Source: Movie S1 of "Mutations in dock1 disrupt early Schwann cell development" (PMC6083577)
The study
The authors use zebrafish carrying mutations in dock1, which encodes an atypical guanine nucleotide exchange factor that can activate the Rho-GTPase Rac1, to ask whether and at which stages this gene matters for Schwann cells, the myelinating glia of peripheral nerves.

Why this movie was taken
It is the wild-type recording, to be compared with a similar one of a dock1 mutant. A living, anaesthetised Tg(foxd3:gfp) larva mounted in agarose was filmed in the region of the posterior lateral line nerve. Green is foxd3:gfp, used in the paper as a marker of Schwann cell identity; other cells are also green. Red is Lifeact-RFP, which binds F-actin, expressed under sox10 control from a plasmid injected at the one-cell stage, so only some cells carry it (mosaic). Single merged panel, confocal, 20× objective, one frame every 3 min for 3 h, from about 30 to 33 h post fertilization. No clock or scale bar is printed.

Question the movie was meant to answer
How do the labelled cells along the nerve behave over time, and where is F-actin within them?

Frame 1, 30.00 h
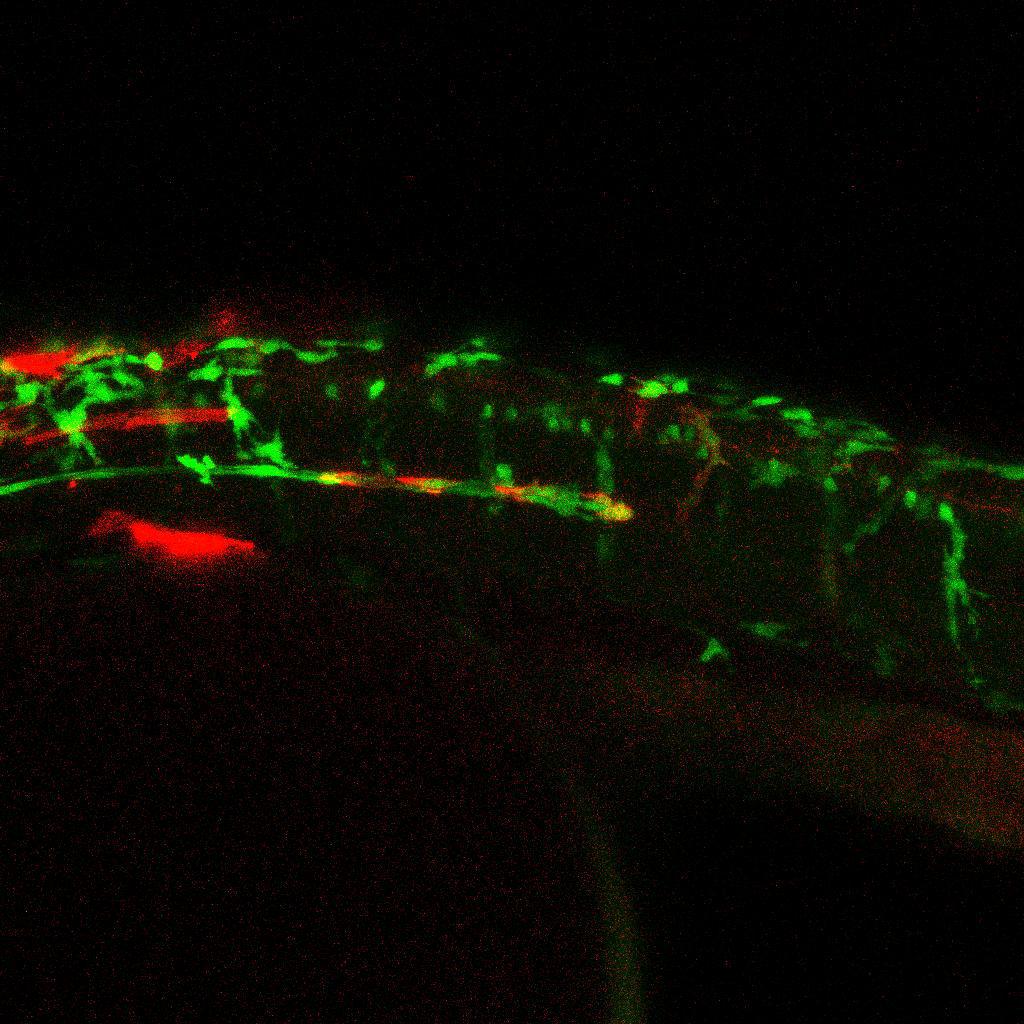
Schwann cell precursors are partway through colonising the posterior lateral line nerve, forming a continuous foxd3:gfp-positive chain that runs from the head side along the flank and ends in a thicker group at mid-trunk. From other work, these neural crest-derived glia migrate tailward along sensory axons, which themselves extend with the migrating lateral line primordium; axonal Neuregulin acting through glial ErbB receptors is needed for this migration (PMC3957165). Neither axons nor primordium is labelled here, so their positions are inferred.

Migration needs actin assembly at protrusions, which Rac1 promotes, and Dock1 can activate Rac1. This wild-type larva therefore sets the normal pattern of advance and F-actin against which the mutant will be judged.

Lifeact-RFP marks several stretches of the chain's distal half, probably a few cells in file. It is strong at their tapered headward ends, where it lines the cell margins as a V, and again in the rounded end of the cell at the chain's very tip. F-actin is therefore rich at both rear and front, fitting cortical bundles in a narrowing rear and possibly a protrusive front; one frame cannot show which the tip's signal is. The GFP-only stretches behind probably just lack the plasmid, so missing Lifeact does not mean missing F-actin.

The dorsal GFP-positive cells and the segmental, branched ones are probably other neural crest derivatives, some travelling ventrally between somites and neural tube. The bright Lifeact-only cells off the nerve, including straight ones resembling muscle fibres, are probably ectopic expression.

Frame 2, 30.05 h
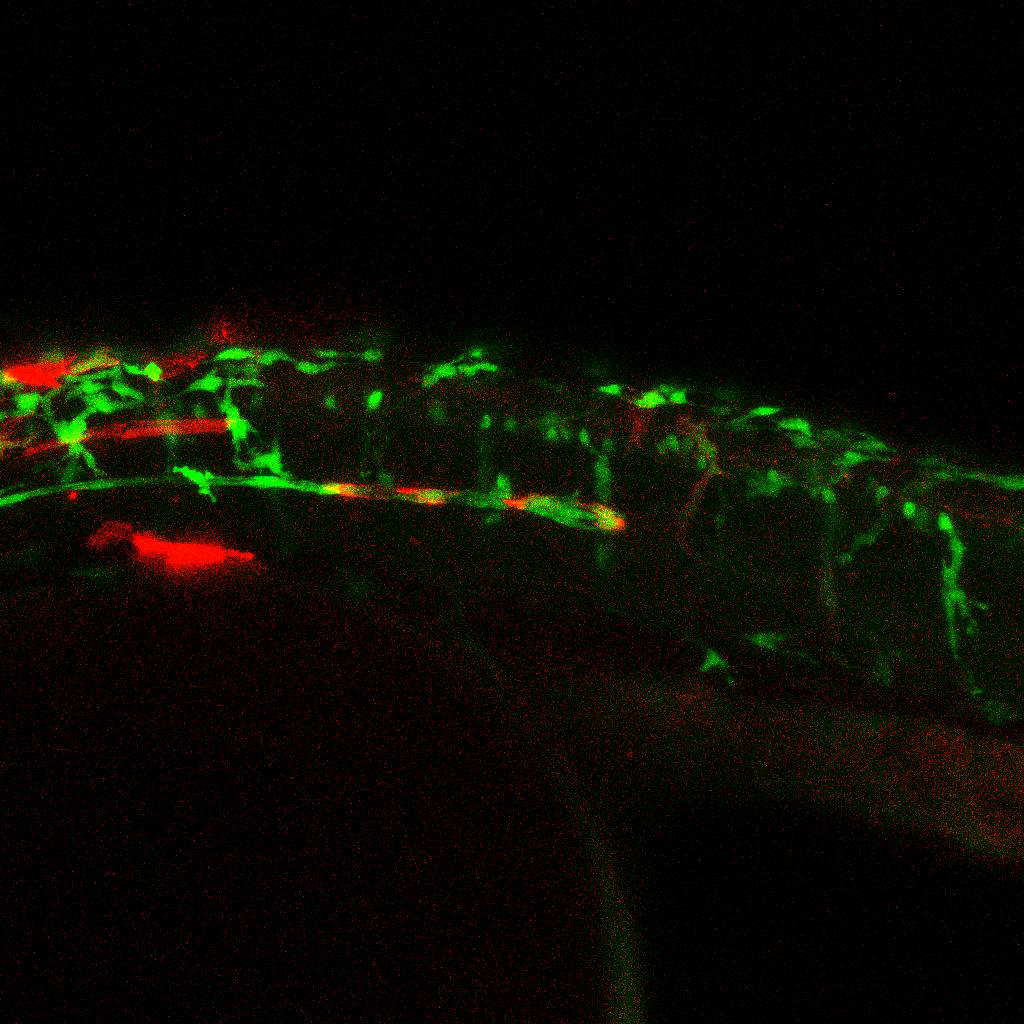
The front of the Schwann cell precursor chain makes no measurable advance in these three minutes. The whole larva drifts, and the chain's tip, the dorsal foxd3:gfp cells and the Lifeact-only cells shift together, so the tip keeps its place relative to the surrounding segments. The headward ends of some marked cells may have crept tailward by about a twentieth of a segment, near the limit of what one interval can show. That is short for a glial group whose progress comes from many small protrusions and retractions.

Within the tip cell, Lifeact-RFP now looks more concentrated at the distal edge, with GFP mainly behind it, whereas the two overlapped across a rounder end before. That could be cortical or protrusive F-actin redistributing toward the front, as Rac1-driven assembly would produce, but a small focus change could give the same look, so it needs to persist. The labelled stretches keep their order. The branched cell lying on the nerve only slightly reshapes its short processes.

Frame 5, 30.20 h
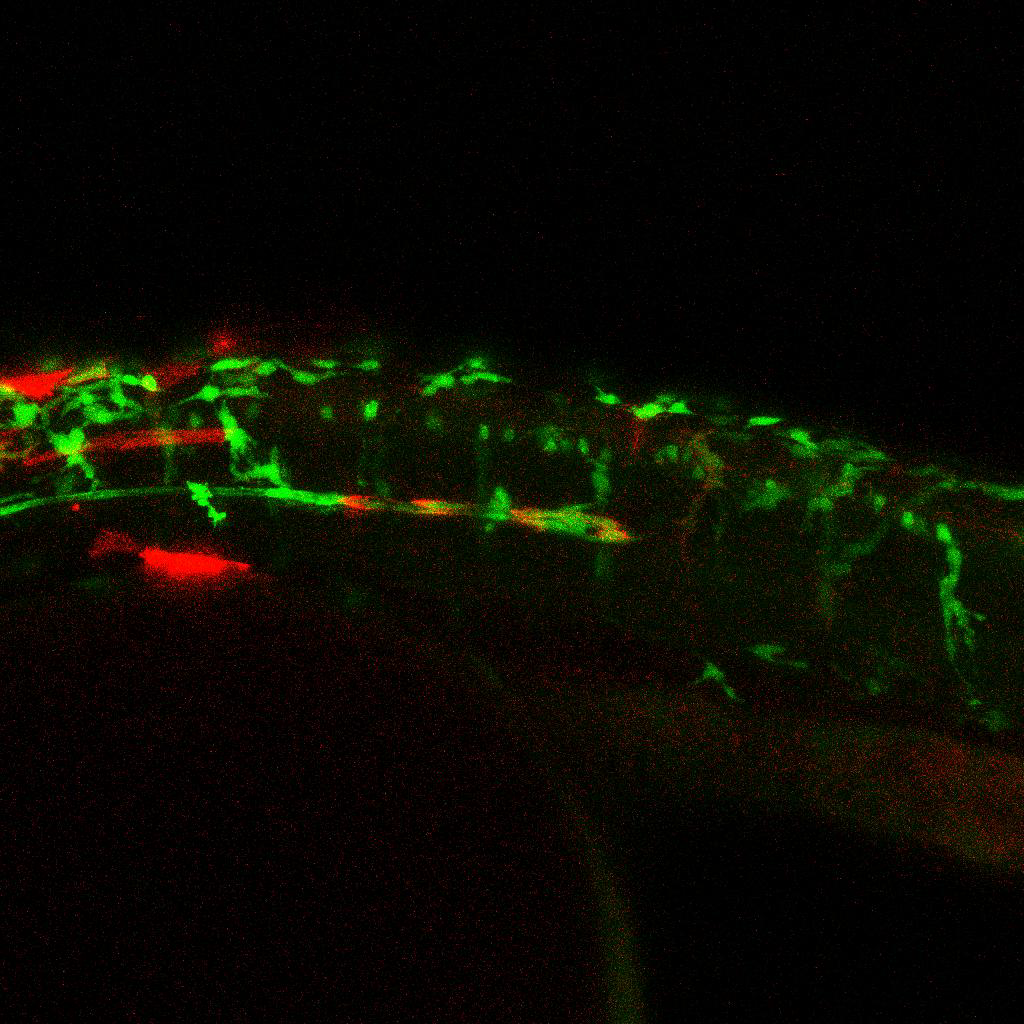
The Schwann cell precursors are now advancing tailward along the nerve, but from behind. With whole-larva drift allowed for, the headward ends of the Lifeact-marked cells have moved tailward by about a tenth of a segment since the last note, while the tip cell's distal end barely shifts relative to the segmental foxd3:gfp column beside it. The labelled part of the chain is therefore closing up on a nearly stationary front, as if rears are being drawn in before the front moves.

The tip cell has tapered from a blunt end into a point, with Lifeact-RFP still at its distal edge and GFP mainly behind. That persistence makes a focus change less likely and fits an F-actin-rich leading protrusion, probably built by Rac-dependent assembly, though Rac activity is not measured. Lifeact also lines the cells' margins and stays strong at their headward ends, so F-actin is not confined to the front.

The branched cell at the nerve changes shape faster, turning from lying along it to crossing it and pushing a knobbly process ventrally. It is probably another crest derivative, perhaps a pigment-cell precursor, crossing the nerve rather than following it.

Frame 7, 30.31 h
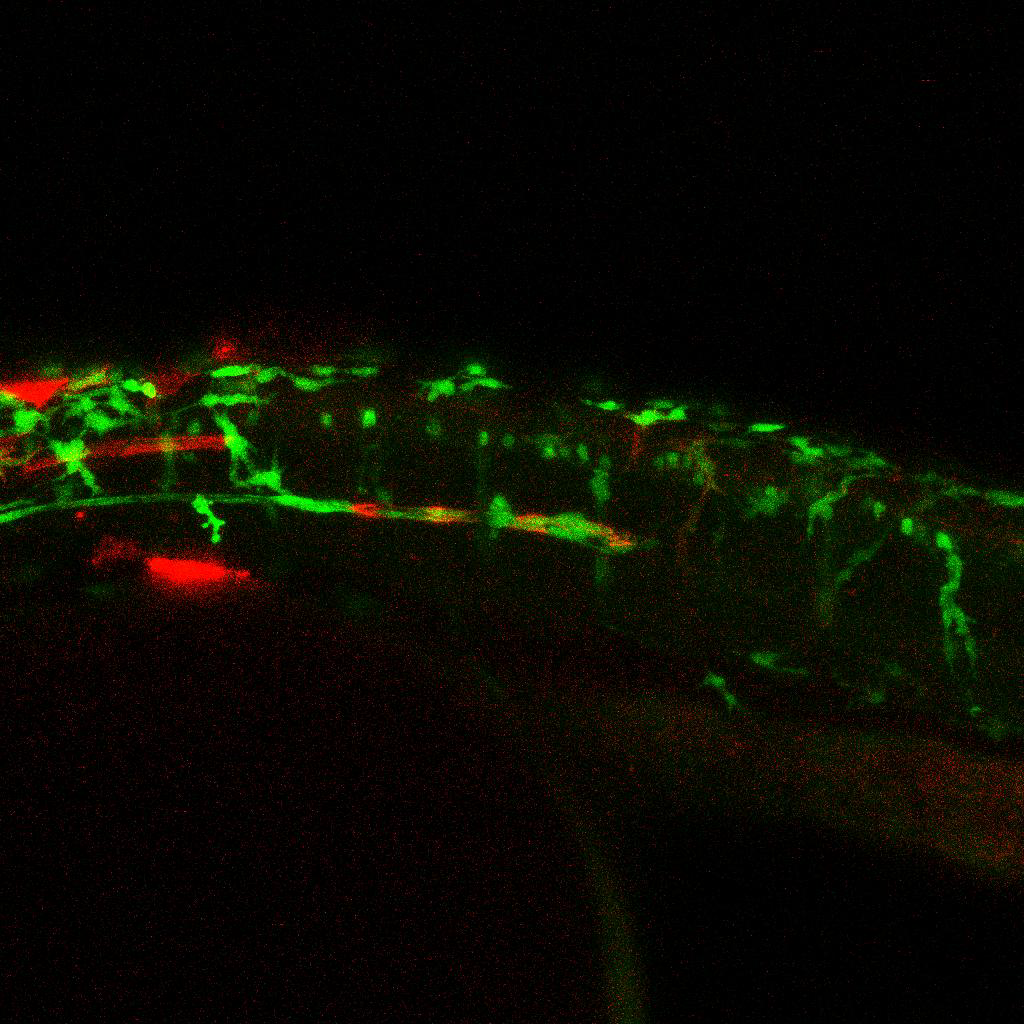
The leading Schwann cell precursor is now probing tailward with a thin foxd3:gfp-positive process that extends past the Lifeact-rich point and the segmental column beside it. The process appears mainly in the last three minutes, so the front begins to advance by quick extension while the cell behind it stays put. The rear Lifeact-marked stretches have again slid tailward by about a tenth of a segment relative to the stationary segmental cells, but the marked distal end has not, so the file is still closing up.

This qualifies the earlier reading: Lifeact is still strong near the tip but no longer marks its foremost edge. The new process may hold too little F-actin to detect, or it may belong to a neighbouring cell without the plasmid; one merged view cannot separate these. It probably explores the axons ahead, and whether it persists or retracts will show if it leads to advance.

The branched cell keeps its dorsal end at the nerve while its knobbly ventral process lengthens and thins, consistent with crossing rather than joining the chain.

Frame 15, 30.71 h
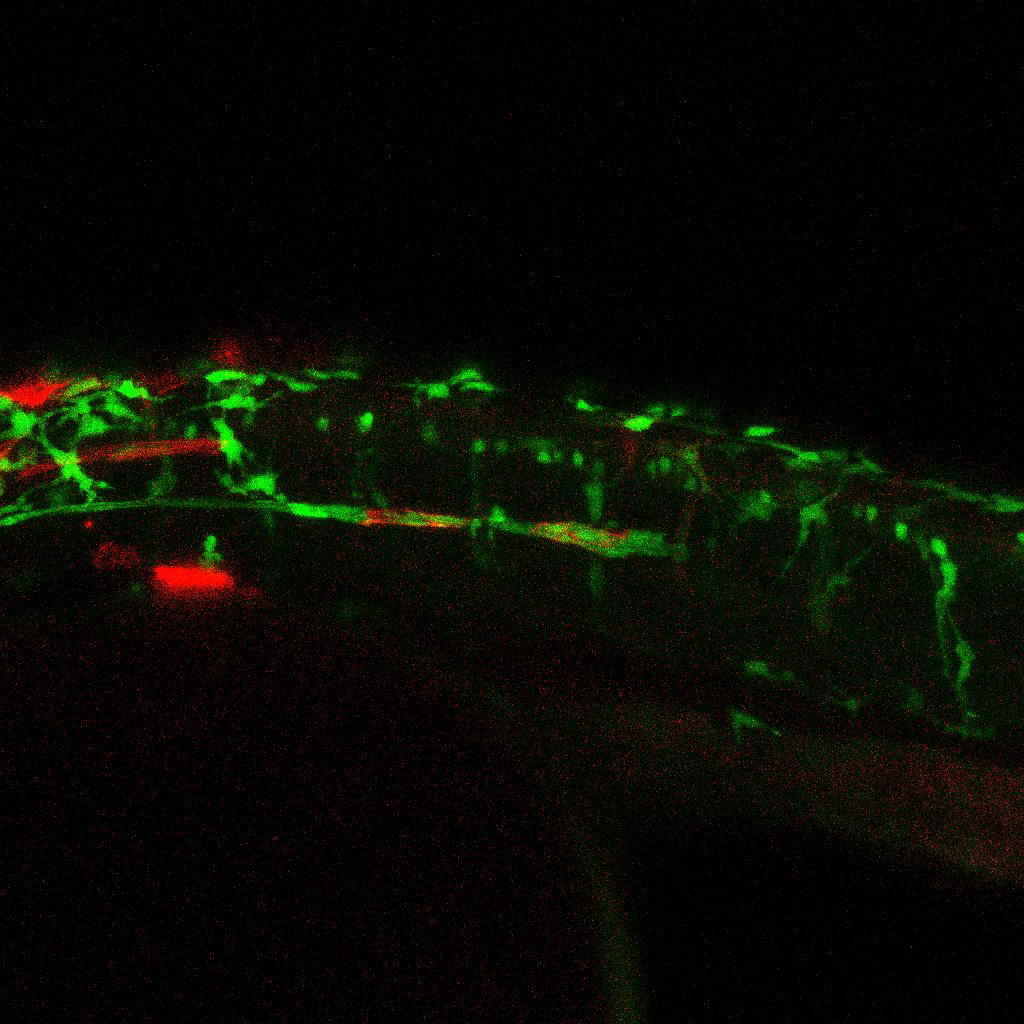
The front of the nerve's glial chain moves tailward because a foxd3:gfp-only part passes the Lifeact-marked cell. The thin process has become a broad, lobed front about a third of a segment farther on, so that probing led to real advance. GFP-only material also thickens along the ventral side of the marked cell's end, continuous with the new lobes. The marked cell's own distal end stays beside the segmental column, while its rear and the stretch behind it draw up tailward, so the marked cells shorten.

A compact Lifeact-RFP spot remains at that stationary distal end until about 30.6 h and then fades, leaving mostly streaks along the cells that suggest cortical or bundled F-actin. The spot led no advance of its own cell, so the earlier reading of a Lifeact-rich leading edge is weakened. The foremost part is probably a neighbour lacking the plasmid that has passed the labelled cell, though a protrusion with too little Lifeact to detect remains possible. The front's own F-actin cannot be judged here.

The branched cell has withdrawn its dorsal end from the nerve and continued ventrally, supporting the view that it crossed rather than joined the chain.

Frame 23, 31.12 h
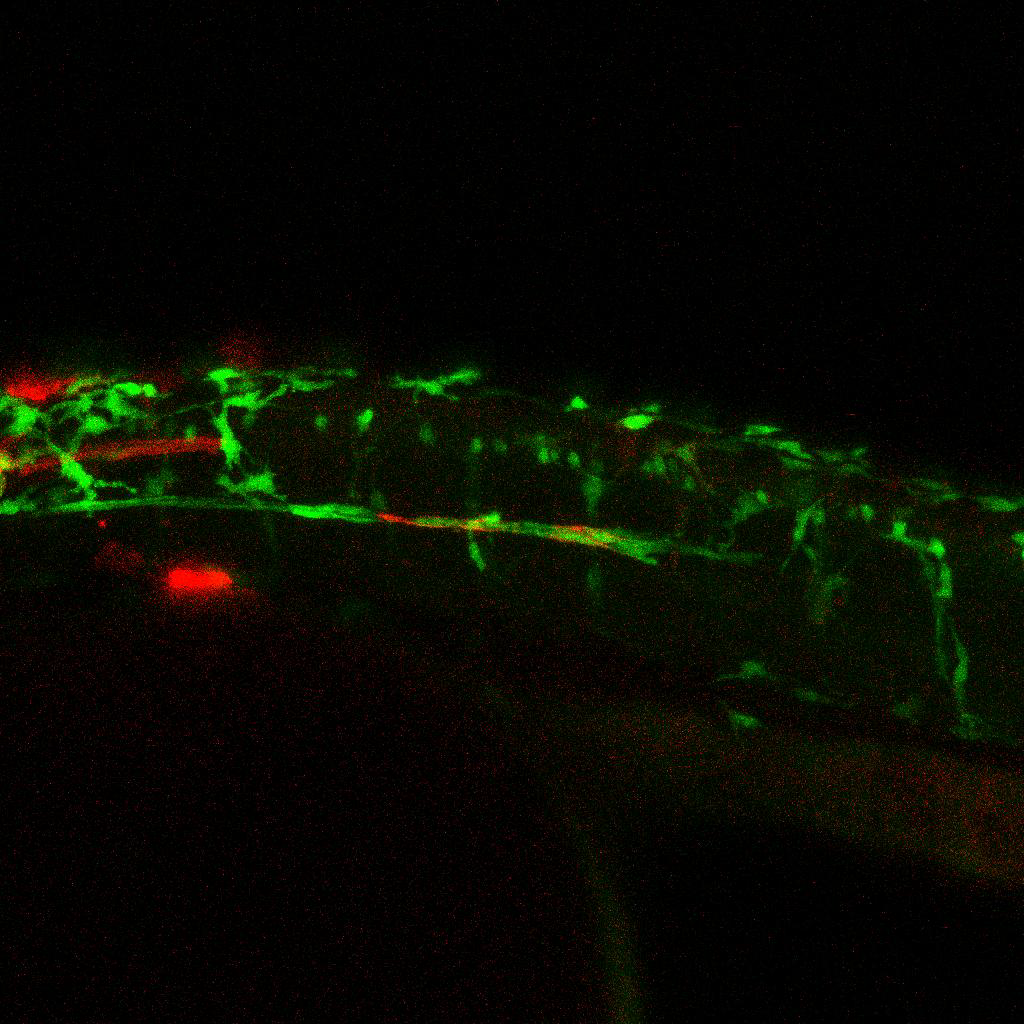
The Schwann cell precursors are colonising the nerve by stretching as well as following. The broad front has drawn out into a long, thin foxd3:gfp-positive process reaching well tailward of its previous limit, mostly in the second half of the interval, while a shorter ventral prong stays near the thicker cells behind. The front is probably exploring more than one path, with the longer process likely following the unlabelled axons.

The trailing end of the rearmost Lifeact-marked stretch has moved tailward much less than the tip and has narrowed to a Lifeact-rich taper, as if that cell were drawing up its rear. Contractile actin could do this, though myosin is not shown. Lifeact still runs along the cell bodies and is not detectable in the foremost process, which may be unlabelled.

Midway along the chain, a foxd3:gfp cell sends a distinct process ventrally off the nerve, probably a segmental crest cell crossing it. The branched cell that crossed earlier fades beside the bright Lifeact-only cell, probably moving out of focus; its fate is not visible.

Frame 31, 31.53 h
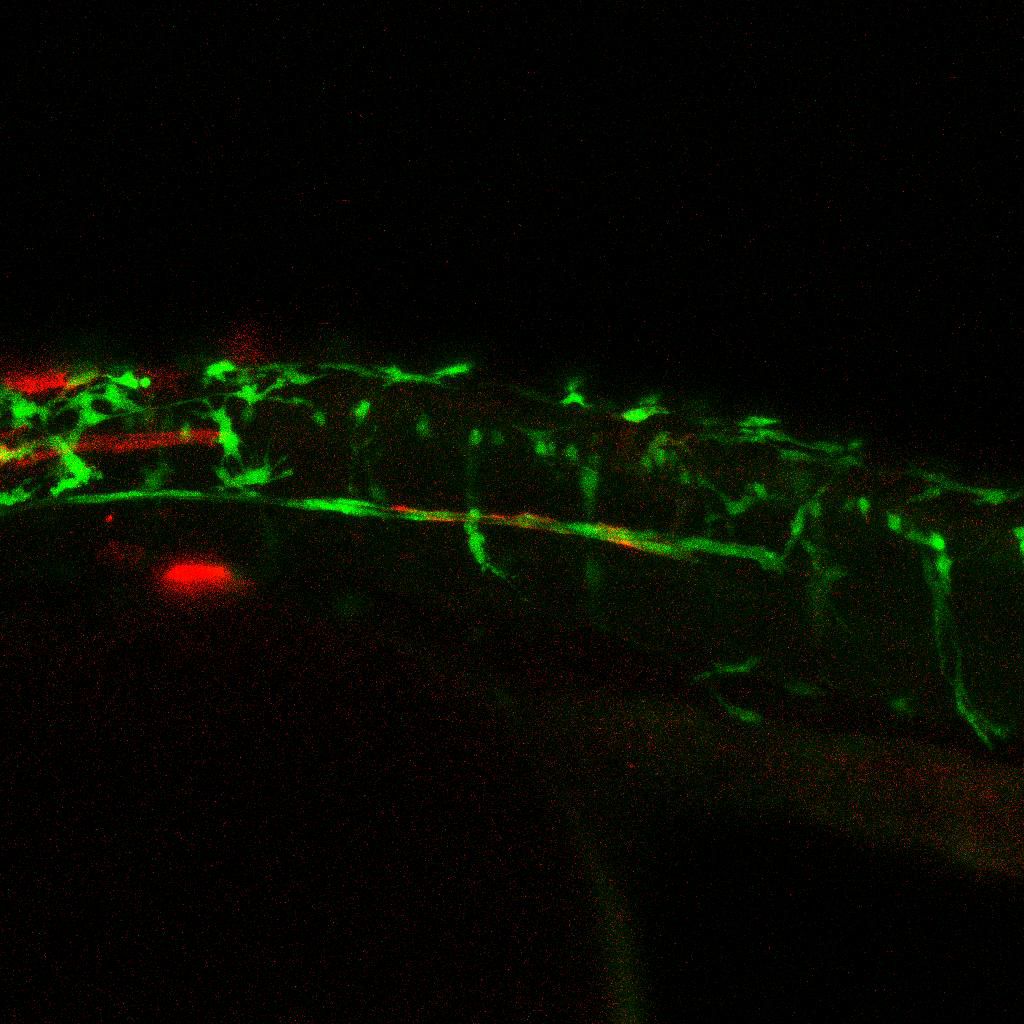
The leading Schwann cell precursors are consolidating the path that the thin process opened. The foxd3:gfp process has thickened into a broad strand, mostly in the second half of the interval, while its tip gained little ground and now approaches the bright segmental cells nearly two segments beyond the column where the front began. Probably cytoplasm or a cell body has moved into the process, or followers have advanced along it, so progress alternates between reaching out and filling in. The ventral prong no longer stands out, consistent with a side branch being withdrawn or folded into the chain.

The marked cell at the front of the Lifeact-labelled group, which had stayed beside its segmental column, now moves off. Late in the interval its distal end extends tailward by roughly 0.4 of a segment, faster than the rear taper, so the marked group lengthens again. The GFP-only cell behind has drawn out, and no gap is visible. F-actin runs as streaks along margins and in the rear taper; the foremost strand remains without detectable Lifeact.

The midway cell has lengthened its ventral process well off the nerve, strengthening the crossing interpretation. Nearer the head, a branched crest cell just dorsal to the nerve fans out fine processes without joining the chain.

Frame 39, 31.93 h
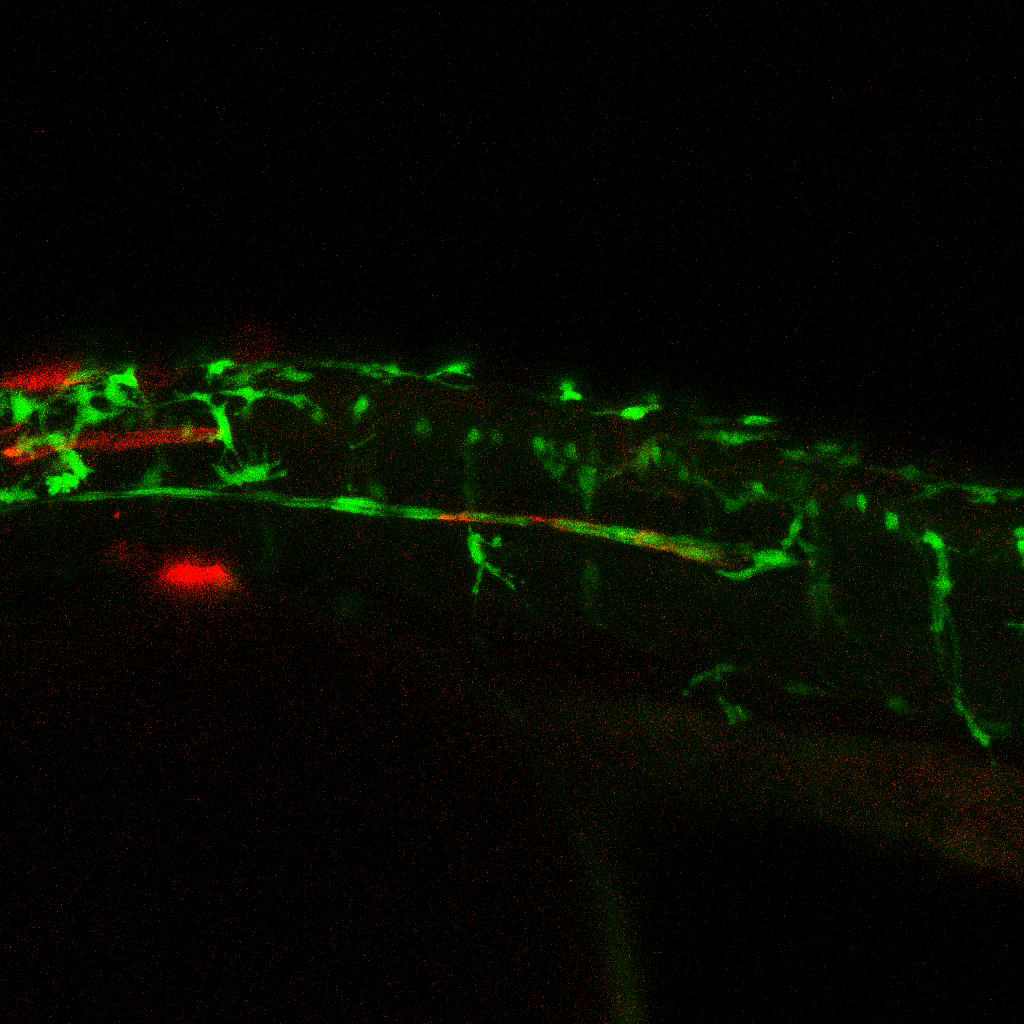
The Lifeact-marked Schwann cell precursors now advance quickly, by about half a segment at both rear taper and distal end, and catch up with a foremost foxd3:gfp cell that has nearly stopped.

The foremost cell first draws in its rear. The broad strand joining it to the marked cell thins to a barely visible thread by about 31.8 h, and the cell gathers into a compact body beside the segmental cells. From about 31.65 h it puts out a new ventral process headward, which lengthens by about a third of a segment until it lies alongside the marked cell's distal end. The body does not move during this, so the process is extending back toward its follower rather than trailing. This cell is therefore probably separate from the marked one and lacks the plasmid, and it may be re-establishing contact with the file, though touching cannot be proved in projection. It may be pausing at the segmental cells or at the end of the available axons.

Lifeact stays streaked along the followers, with a faint narrow extension at the marked cell's distal end, where F-actin could serve protrusion.

The midway crest cell splits its ventral process into several branches and, by about 31.9 h, pulls its body free of the nerve.

